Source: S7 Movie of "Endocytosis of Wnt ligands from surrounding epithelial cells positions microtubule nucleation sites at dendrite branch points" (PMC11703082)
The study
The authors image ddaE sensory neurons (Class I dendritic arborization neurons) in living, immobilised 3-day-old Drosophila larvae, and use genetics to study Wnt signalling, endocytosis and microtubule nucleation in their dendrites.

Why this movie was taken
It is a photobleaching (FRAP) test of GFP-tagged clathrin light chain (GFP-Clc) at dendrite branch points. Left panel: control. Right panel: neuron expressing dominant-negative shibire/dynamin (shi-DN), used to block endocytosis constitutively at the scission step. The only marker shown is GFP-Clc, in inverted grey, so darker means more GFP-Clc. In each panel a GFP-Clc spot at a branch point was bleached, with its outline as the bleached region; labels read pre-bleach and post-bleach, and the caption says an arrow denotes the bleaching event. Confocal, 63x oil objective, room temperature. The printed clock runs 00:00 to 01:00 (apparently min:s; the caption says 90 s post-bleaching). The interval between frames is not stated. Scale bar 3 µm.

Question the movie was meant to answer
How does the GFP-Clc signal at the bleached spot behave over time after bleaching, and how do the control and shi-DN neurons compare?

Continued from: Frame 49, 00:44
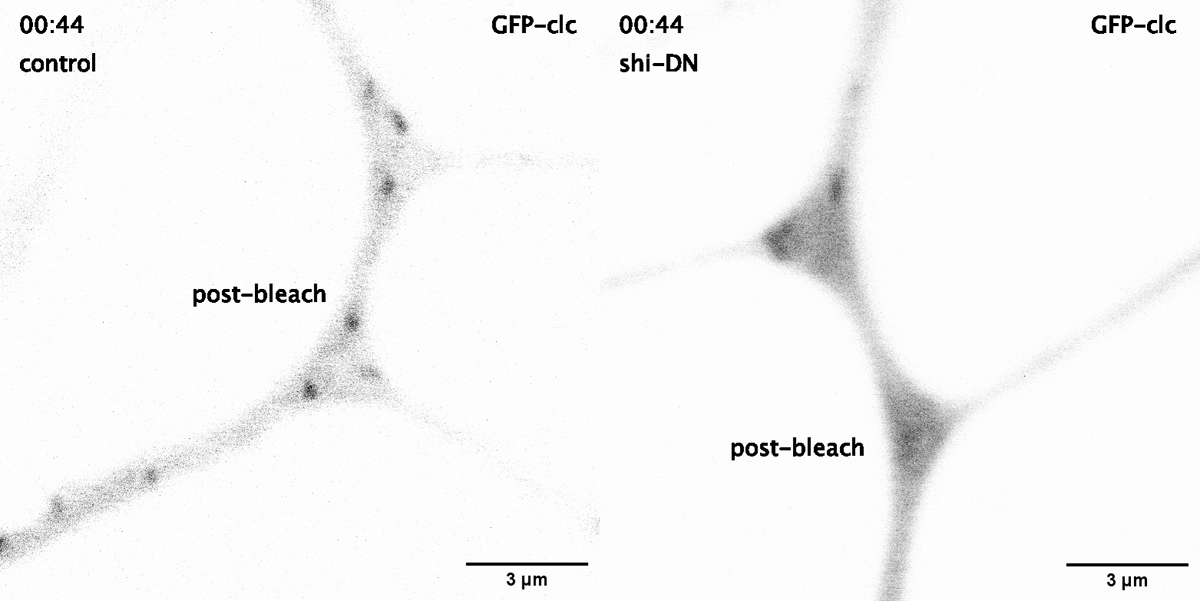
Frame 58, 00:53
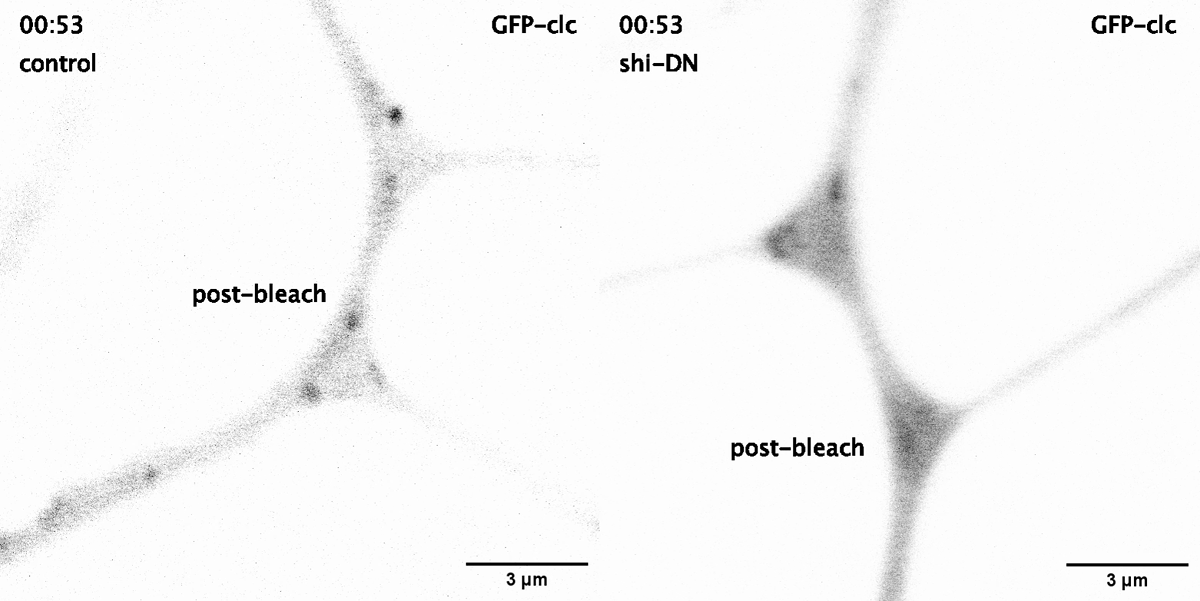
The control neuron's bleached site keeps the clathrin it has regained. Its punctum stays in place, strongest around 00:46 and slightly weaker afterward. By 00:53 it matches its reference neighbour, but only because the neighbour has dimmed and spread since 00:50, so this parity is not further recovery. A site that stays put while holding its signal still fits exchange into a retained coat.

Beside that neighbour, a faint punctum appears about 0.5 µm away at 00:46 and is gone by 00:48. It may have been a small carrier merging with the neighbour, uncoating or leaving focus. At the control's upper branch point, the elongated cluster draws into one compact, strong punctum from 00:50 while the punctum at its base fades. Such opposite changes rule out uniform dimming and suggest local clathrin rearrangement, perhaps with some tilt in focus.

In the shi-DN neuron, the low concentration at the target persists about 50 s after bleaching and is marginally stronger, yet it remains broad and never becomes a spot like the original. The unbleached patches stay in their corners with about half their starting contrast. Clathrin return there still looks slow and small; a return as strong as the control's would stand out even over this cytosolic background.

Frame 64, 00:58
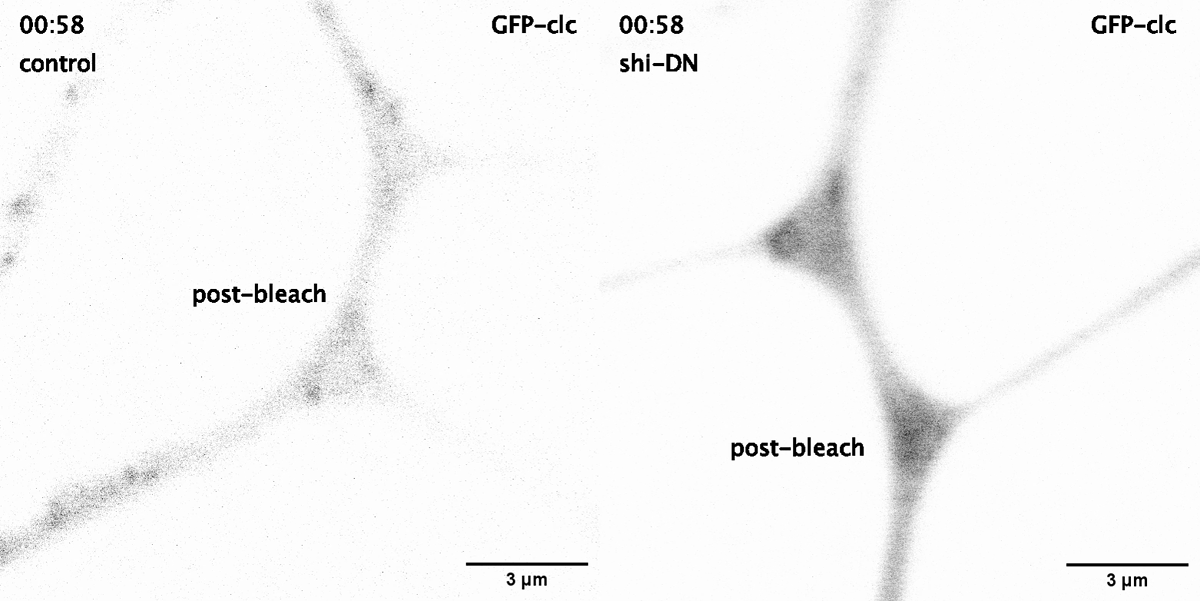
The control neuron's bleached site neither gains nor demonstrably loses clathrin here, because the focal plane slides off its branch points. The target punctum is still distinct at 00:54, then softens and barely exceeds the cytosol by 00:58. Its unbleached neighbour becomes compact and stronger than the target again at 00:53-00:55, then dims too. The thin side branches fade while puncta sharpen in a neighbouring process that had been a blur, so a focus change explains this better than synchronous uncoating. The neighbour's quick rebound confirms that the equal brightness at 00:53 was transient, and recovery at the target remains partial.

At the control's upper branch point, the compact punctum fades from about 00:54 as another becomes distinct farther along the dendrite. Clathrin carriers may be rearranging, but defocus prevents a firm reading.

The shi-DN neuron stays in view and changes little: diffuse GFP-Clc fills the bleached branch point, with the same broad, weak peak at the target and no compact spot about 55 s after bleaching, while the unbleached patches keep to their corners. Slow coat exchange remains the likeliest reading, though loss of the target from focus is not excluded.

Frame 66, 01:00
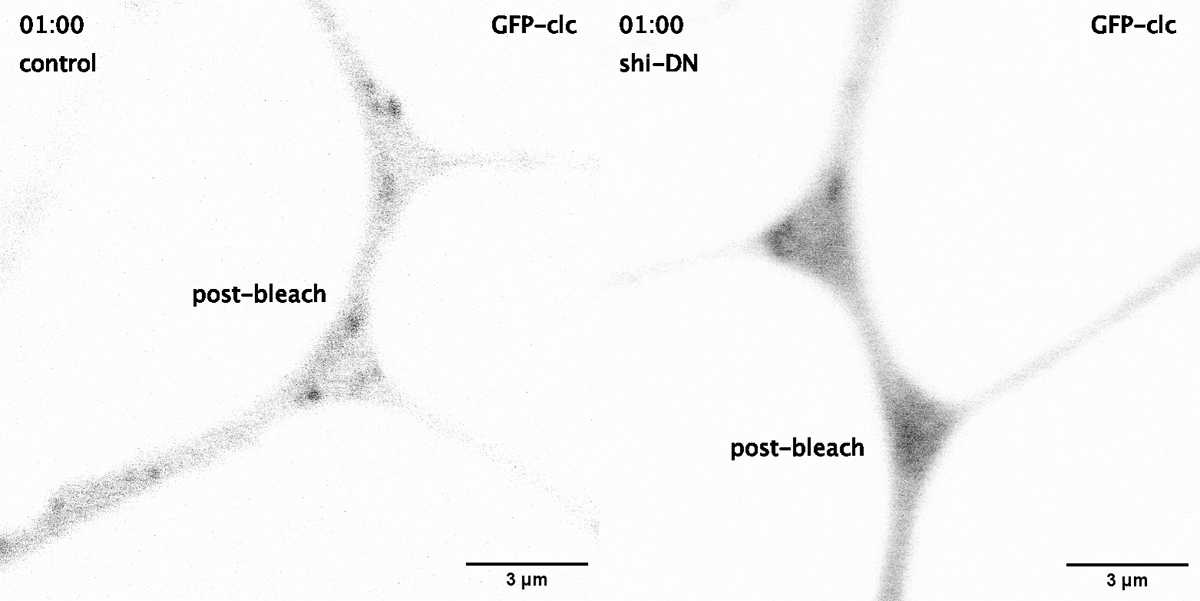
The control neuron's bleached site still holds its regained clathrin: the punctum sharpens again in its original place by 01:00, only slightly weaker than its unbleached neighbour. The upper pair, the punctum at the base of the upper branch point and the thin side branches return with it while the neighbouring process blurs, so the fading at 00:58 was defocus, not uncoating, and this rebound is not new recovery. Faint puncta near the lower side branch also reappear.

The shi-DN neuron ends almost unchanged, about 58 s after bleaching. Soluble GFP-Clc refilled its branch point early, and a broad, weak concentration now sits at the target, but no compact spot like the original has re-formed. The unbleached patches remain in their corners, much fainter than at the start.

Together, the control shows partial clathrin return within seconds, probably by exchange into a retained coat, whereas clathrin in the shi-DN structure probably turns over slowly when scission is blocked. With one neuron per genotype, fading of the unbleached references in both, and possible loss of the target from focus, dynamin dependence is suggested rather than proven.

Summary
Clathrin triskelia cycle between a soluble pool and membrane coats at dendrite branch points; dynamin normally frees coated vesicles before uncoating. Before bleaching, the control neuron held compact GFP-Clc puncta, while the shi-DN neuron had one large spot and irregular patches in the corners of its upper branch point. At about 00:02 both targets lost their fluorescence, and the soluble pool around both dropped. That pool refilled mostly within 2-4 s in both neurons. In the control, a faint punctum returned in place by 00:04-00:05, strengthened until about 00:09, gained a little more to about 00:26, then fluctuated with focus and was still present at 01:00. No carrier was seen arriving, so triskelia probably exchanged into a retained coat, though new assembly there is possible; in HeLa cells coat clathrin recovers with a half-time of about 4 s (PMC6279376). In the shi-DN neuron only a broad, weak concentration built up slowly at the target, and no compact spot re-formed. Clathrin supply was therefore probably not limiting; slow turnover at the blocked structure is likelier.

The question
The control's bleached GFP-Clc spot recovers partially within seconds, to roughly a third of its starting contrast, whereas the shi-DN spot regains well under a fifth by 01:00, about 58 s after bleaching. Both starting spots are saturated in the display, so these fractions are upper limits. Frames 00:00 and 00:02 show the loss, 00:29 and 00:44 the control's return, and 01:00 the final contrast. The movie answers the comparison partly. Near parity between the control target and its neighbour at 00:44-00:53 reflects that neighbour losing more than half its contrast. A return as strong as the control's would have been visible over the shi-DN cytosol, but a weak one could be hidden or imitated by branch-point thickness and focus, and its structure was larger to begin with. A companion bleaching movie with shi-ts1 points the same way: its control refills while the blocked site stays near cytosolic level for about 20 s, then shows a faint late return. One neuron per genotype here still cannot establish that dynamin is required for the turnover.

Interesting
1. The shi-DN neuron keeps clathrin in the corners of its upper branch point for the whole minute, while the patches lose more than half their contrast and the diffuse pool beside them holds steady. Stalled pits may be anchored where the dendrite narrows. Confidence is high for position, low for cause: control puncta fade too, so imaging loss or focus may explain the dimming. Membrane and AP-2 markers, with electron microscopy, could identify the structures.

2. The shi-DN branch point regains most of its diffuse GFP-Clc within about 2-3 s while its spot stays lost, suggesting a mobile pool that exchanges poorly with coats. Confidence is moderate. Bleaching cytosol and corner patches separately, in expression-matched neurons, would test this; a volume marker would show whether the darker branch points, and the weak late peak at the target, simply reflect thickness.

3. The control neuron has stationary puncta beside short-lived, shifting ones; a companion of the strong punctum moved off or vanished at 00:31. The paper's other movies describe the same two populations and show AP2 at stationary clathrin puncta, so the stationary ones are probably plasma-membrane endocytic sites and the others small carriers. Confidence is high for mixed behaviour, moderate for identity, since AP2 was not imaged here. Fast volumetric imaging with AP-2 and Rab5 would show whether carriers leave the stationary sites.

